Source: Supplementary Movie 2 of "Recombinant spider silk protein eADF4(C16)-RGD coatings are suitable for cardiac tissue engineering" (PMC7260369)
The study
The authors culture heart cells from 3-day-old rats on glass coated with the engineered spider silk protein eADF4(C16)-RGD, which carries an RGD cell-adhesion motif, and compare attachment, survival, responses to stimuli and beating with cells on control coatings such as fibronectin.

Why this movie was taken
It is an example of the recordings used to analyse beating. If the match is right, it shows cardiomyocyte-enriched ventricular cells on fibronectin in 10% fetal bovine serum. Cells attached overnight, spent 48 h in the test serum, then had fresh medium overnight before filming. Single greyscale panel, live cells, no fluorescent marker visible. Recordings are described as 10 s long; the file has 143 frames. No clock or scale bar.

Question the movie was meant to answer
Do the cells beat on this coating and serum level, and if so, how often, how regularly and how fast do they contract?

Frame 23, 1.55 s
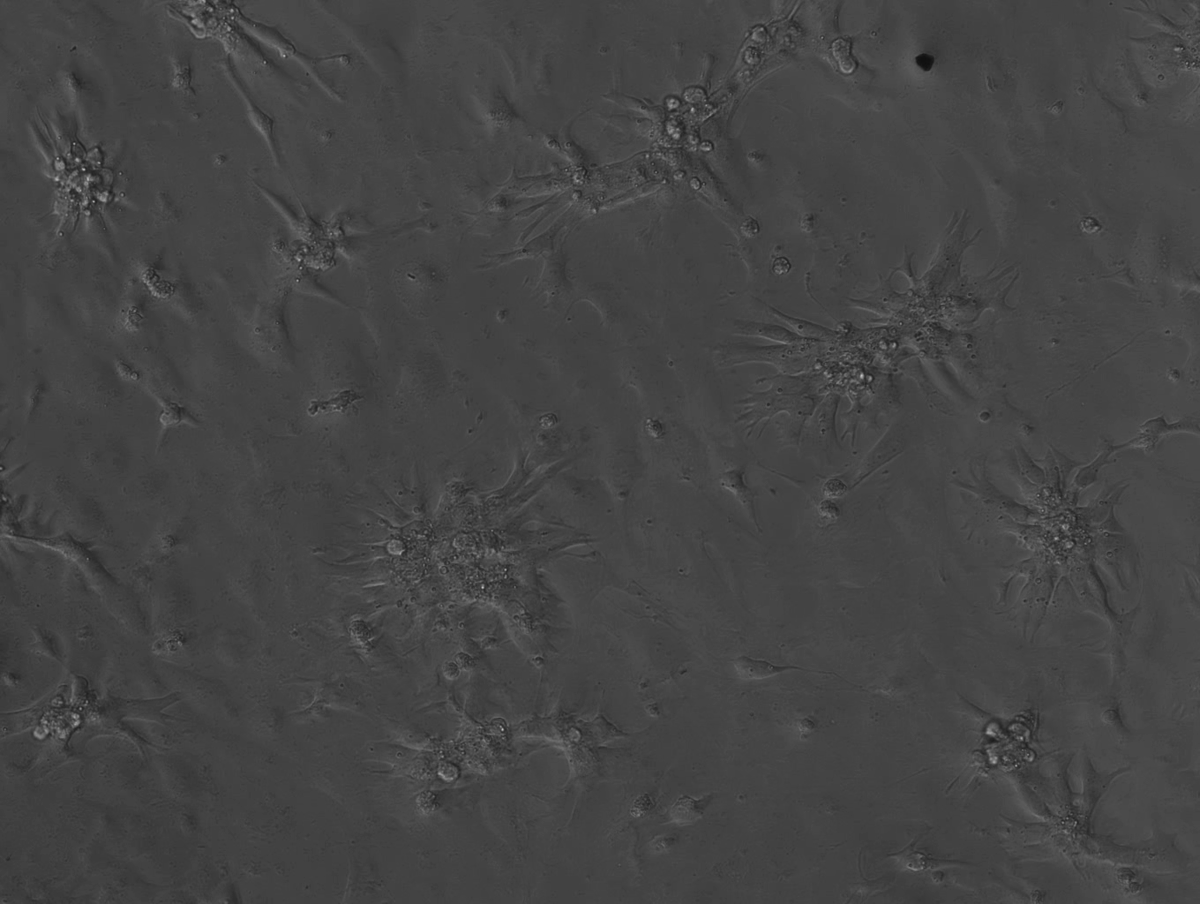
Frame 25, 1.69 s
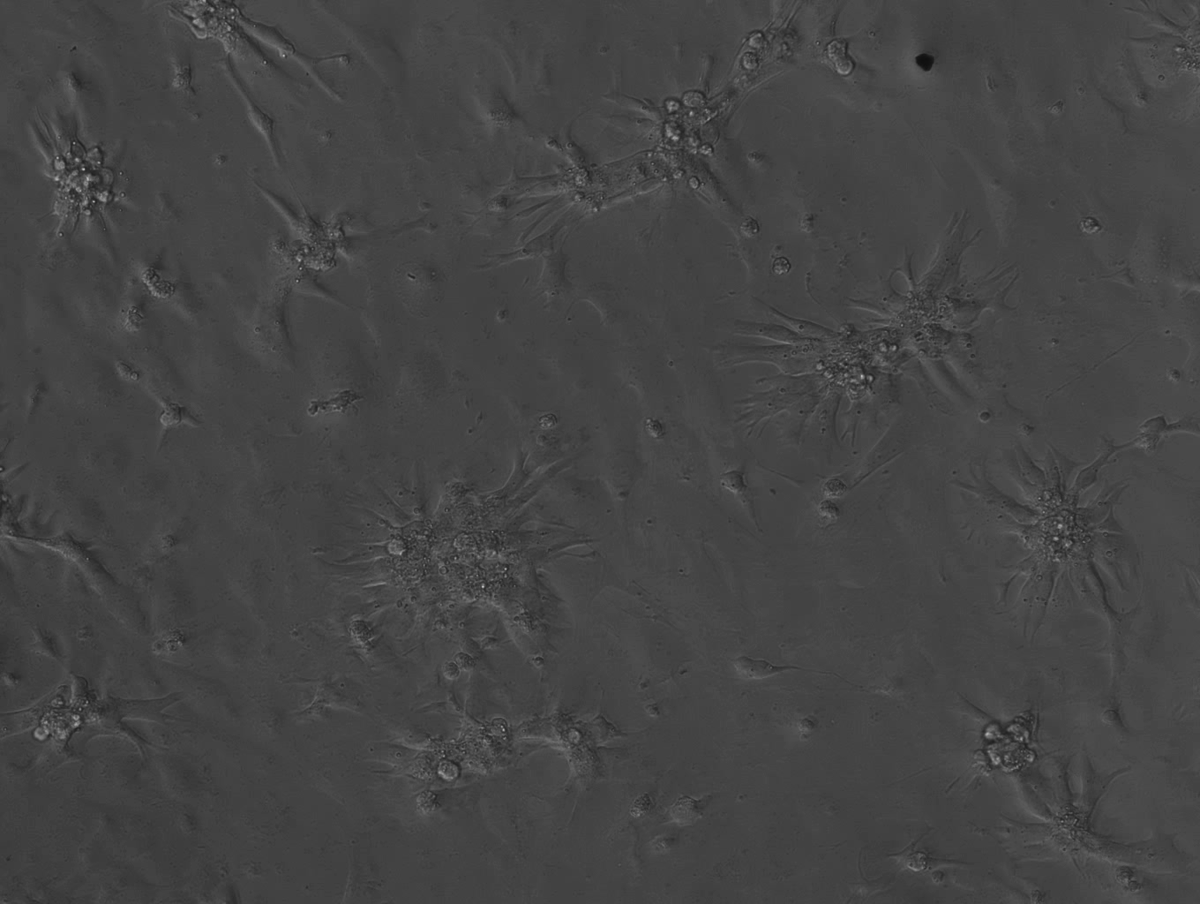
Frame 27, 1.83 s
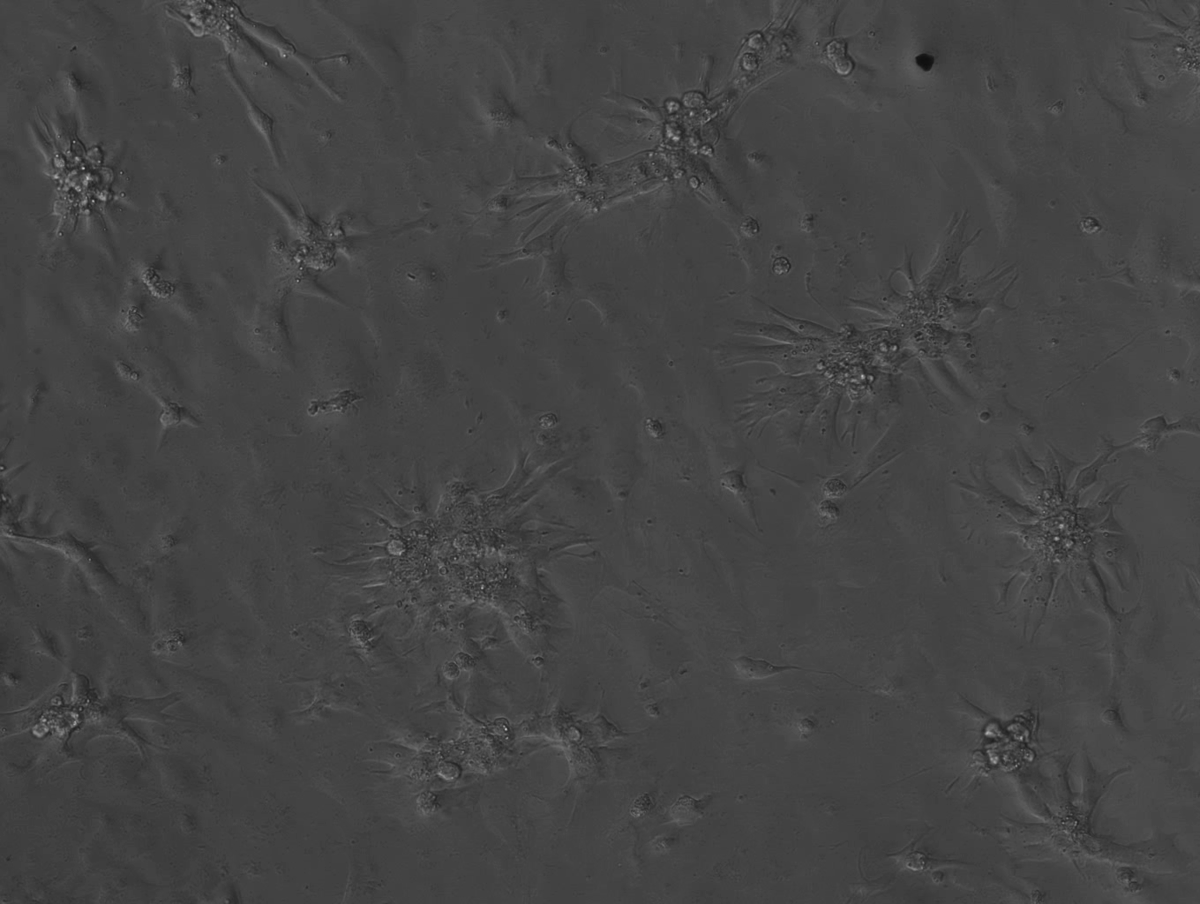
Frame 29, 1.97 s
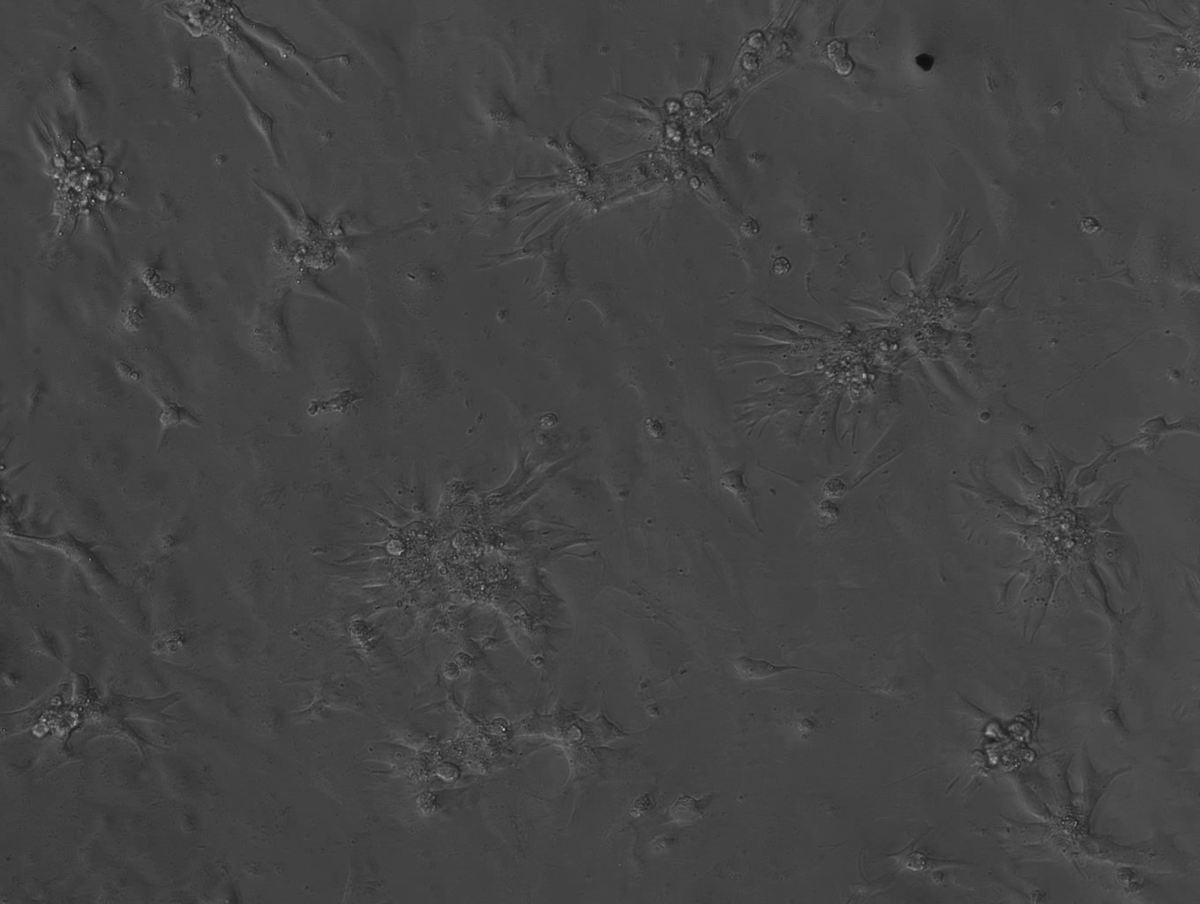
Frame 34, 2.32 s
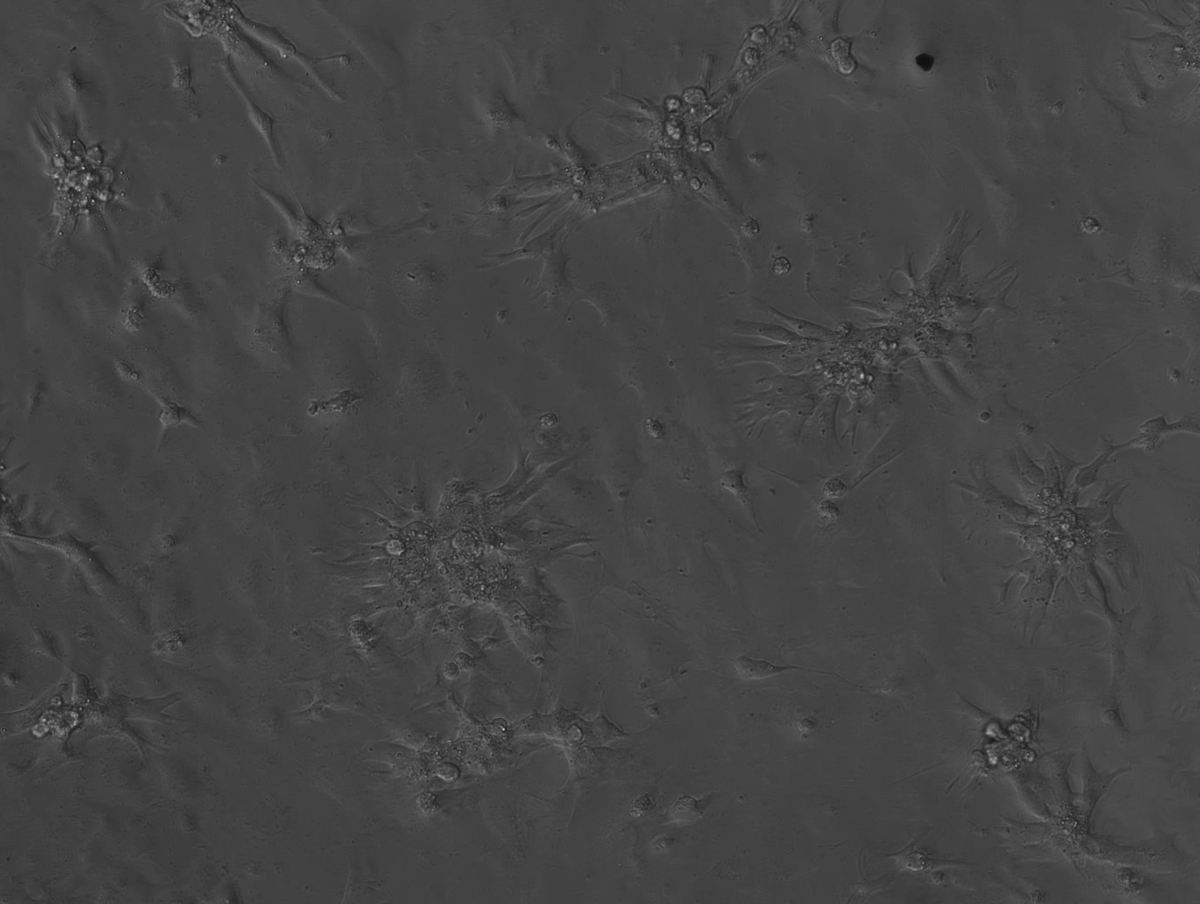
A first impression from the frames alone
The firing order of the islands repeats once and then reverses completely in the third beat. Seen: beats 1 and 2 run rosette (1.48, 4.04 s), central pair (1.53, 4.08 s), radial (1.60, 4.15 s), then branched and double-cored (1.63 to 1.66, about 4.20 s). Beat 3 runs branched and double-cored (7.01 to 7.03 s), radial (7.09 s), central pair and rosette (7.16 to 7.17 s). Known: leading sites can change in neonatal rat cultures. Inference: visually separate islands act as one network that conducts both ways, with at least two possible entry sites for excitation. A beat rate averaged over one region would miss this. A wave entering from outside the field on either side would look the same, so the true pacemakers need not be these islands.

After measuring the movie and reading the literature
Heart-cell islands fire in reversed order once
In one ten-second film, separate clumps of rat heart cells contracted from left to upper right in two beats and from upper right to left in the third, so a published pair of clumps described as out of step in two beats and aligned in the third really shows a delay that changed sign.

What is missing comes first. There is one reversed beat out of three in one film; no voltage or calcium, no view beyond the field, no way to tell electrical from mechanical coupling. Cause is therefore inferred throughout.

What is seen is firm. Heart cells here gather into about 13 islands. In beats 1 and 2 the left side moves first (the north-west rosette alone in beat 2, with neighbours in beat 1), then south-east and east, then the top branched and double-cored islands, with a north-east corner island last. In beat 3 that corner island moves alone first, then top and double-cored, then east, then the left. Of region pairs more than one frame apart in beats 1 and 2, 59 of 59 flip in beat 3. The result holds at thresholds from 30 to 60%, smoothed or raw; at the worst setting, raw 20%, 50 of 57 flip. Order is resolved between groups, not inside them, and the mirror is inexact: the corner is 67 ms earlier than a mirror predicts. "Reverses completely" is too strong.

The best reading is a weakly coupled network entered from two sides. Each island beats once per beat and the lags change sign as a set. The corner led after a longer pause, as if it escaped when the other side was late. Against a simple picture, some lags shifted by 21-36 ms between beats 1 and 2, so the delays are not fixed, and oscillators drifting in phase remain possible. The rosette also twitches alone without a beat, so I no longer count its last-frame movement as a fourth beat.

None of the three other movies reverses. The other island movie keeps 35 of 35 pairs in order over 8 beats, so reversal is not shown to be a general property of islands on silk.

The paper shows part of this. Fig. 6c is this field, labelled spider silk, so the film is not on fibronectin. The authors mark clusters A and B as out of step in beats 1 and 2 and draw one line through both in beat 3. By onset, B leads by 96 and 126 ms and then trails by 143 ms. By mid-contraction the third beat does look nearly aligned, because A stays contracted longer, so their drawing is fair but hides the sign change, visible in the enlarged print. Figs 2 and 3 and Supplementary Fig. 2 add nothing on order.

Changing origins are well known in such cultures; PMC9541716 also links them to longer intervals. New here are only the separate islands on silk and the re-reading of Fig. 6c.

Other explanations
1. Sampling, codec or measurement error: about 0.02. Lags reach 1-3 frames; raw frames and thresholds agree except at raw 20%.
2. Splice or reversed playback: about 0.01. Three of 3 beats keep fast rise and slow fall.
3. Uncoupled islands coinciding by chance: about 0.04. Each has 3 beats of 3 within 0.23 s.
4. Coupled oscillators with phase drift, no travelling wave: about 0.10. For: lags at NW, top and NE shifted 21-36 ms between beats 1 and 2. Against: that is much smaller than the flip of up to 420 ms, and 59 of 59 pairs kept their order. Three beats cannot exclude it.
5. Mechanical triggering through substrate or cell sheet: about 0.07; untested. The ground between islands moves slightly in each beat.
6. Re-entry: about 0.01. Spread takes about 0.2 s, intervals are 2.5-3.1 s.

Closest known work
Nearest: PMC9541716 (opened). Murine ventricular cultures on microelectrode arrays: the origin of spontaneous excitation changes abruptly, and longer intervals go with larger changes of origin. Same: abrupt change, after the longer interval. Differs: monolayers, electrical recording, many beats. Left as new: the case of visibly separate islands on silk, and the re-reading of Fig. 6c.
PMC4452796 (opened): neonatal rat monolayers, mean 1.3 (glass) to 2.8 (PDMS) initiation sites, taking over in turn. Differs: continuous layer, no silk.
PMC3123623 (opened): myocytes joined by fibroblasts, delays 0.7-11 ms, sometimes losing synchrony. Possible bridge; delays much shorter, no reversal in the passages read.
PMC4632504 (opened): myocyte-fibroblast co-cultures; no island order in the passages read.
PMC8178324 (abstract only): synchronised intervals in clusters.
PMC7260369 (source, opened): partly shown in Fig. 6c.

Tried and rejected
Codec, duplicates, splice, reversed playback; re-entry (timing). Return to a NW start in the last frame: NW moves alone in frame 143, but it also twitched alone at frames 85-87 with no beat, so a local twitch fits as well; withdrawn as evidence. Local twitch as trigger of each beat: top-left island twitches at frames 54-57 before beat 2, none seen before beat 1. Fixed delays: contradicted by the 21-36 ms shifts between beats 1 and 2. Order of the beat before the movie: only its tail is seen. Order inside a group and conduction speed: not resolvable (frame step; no scale bar).

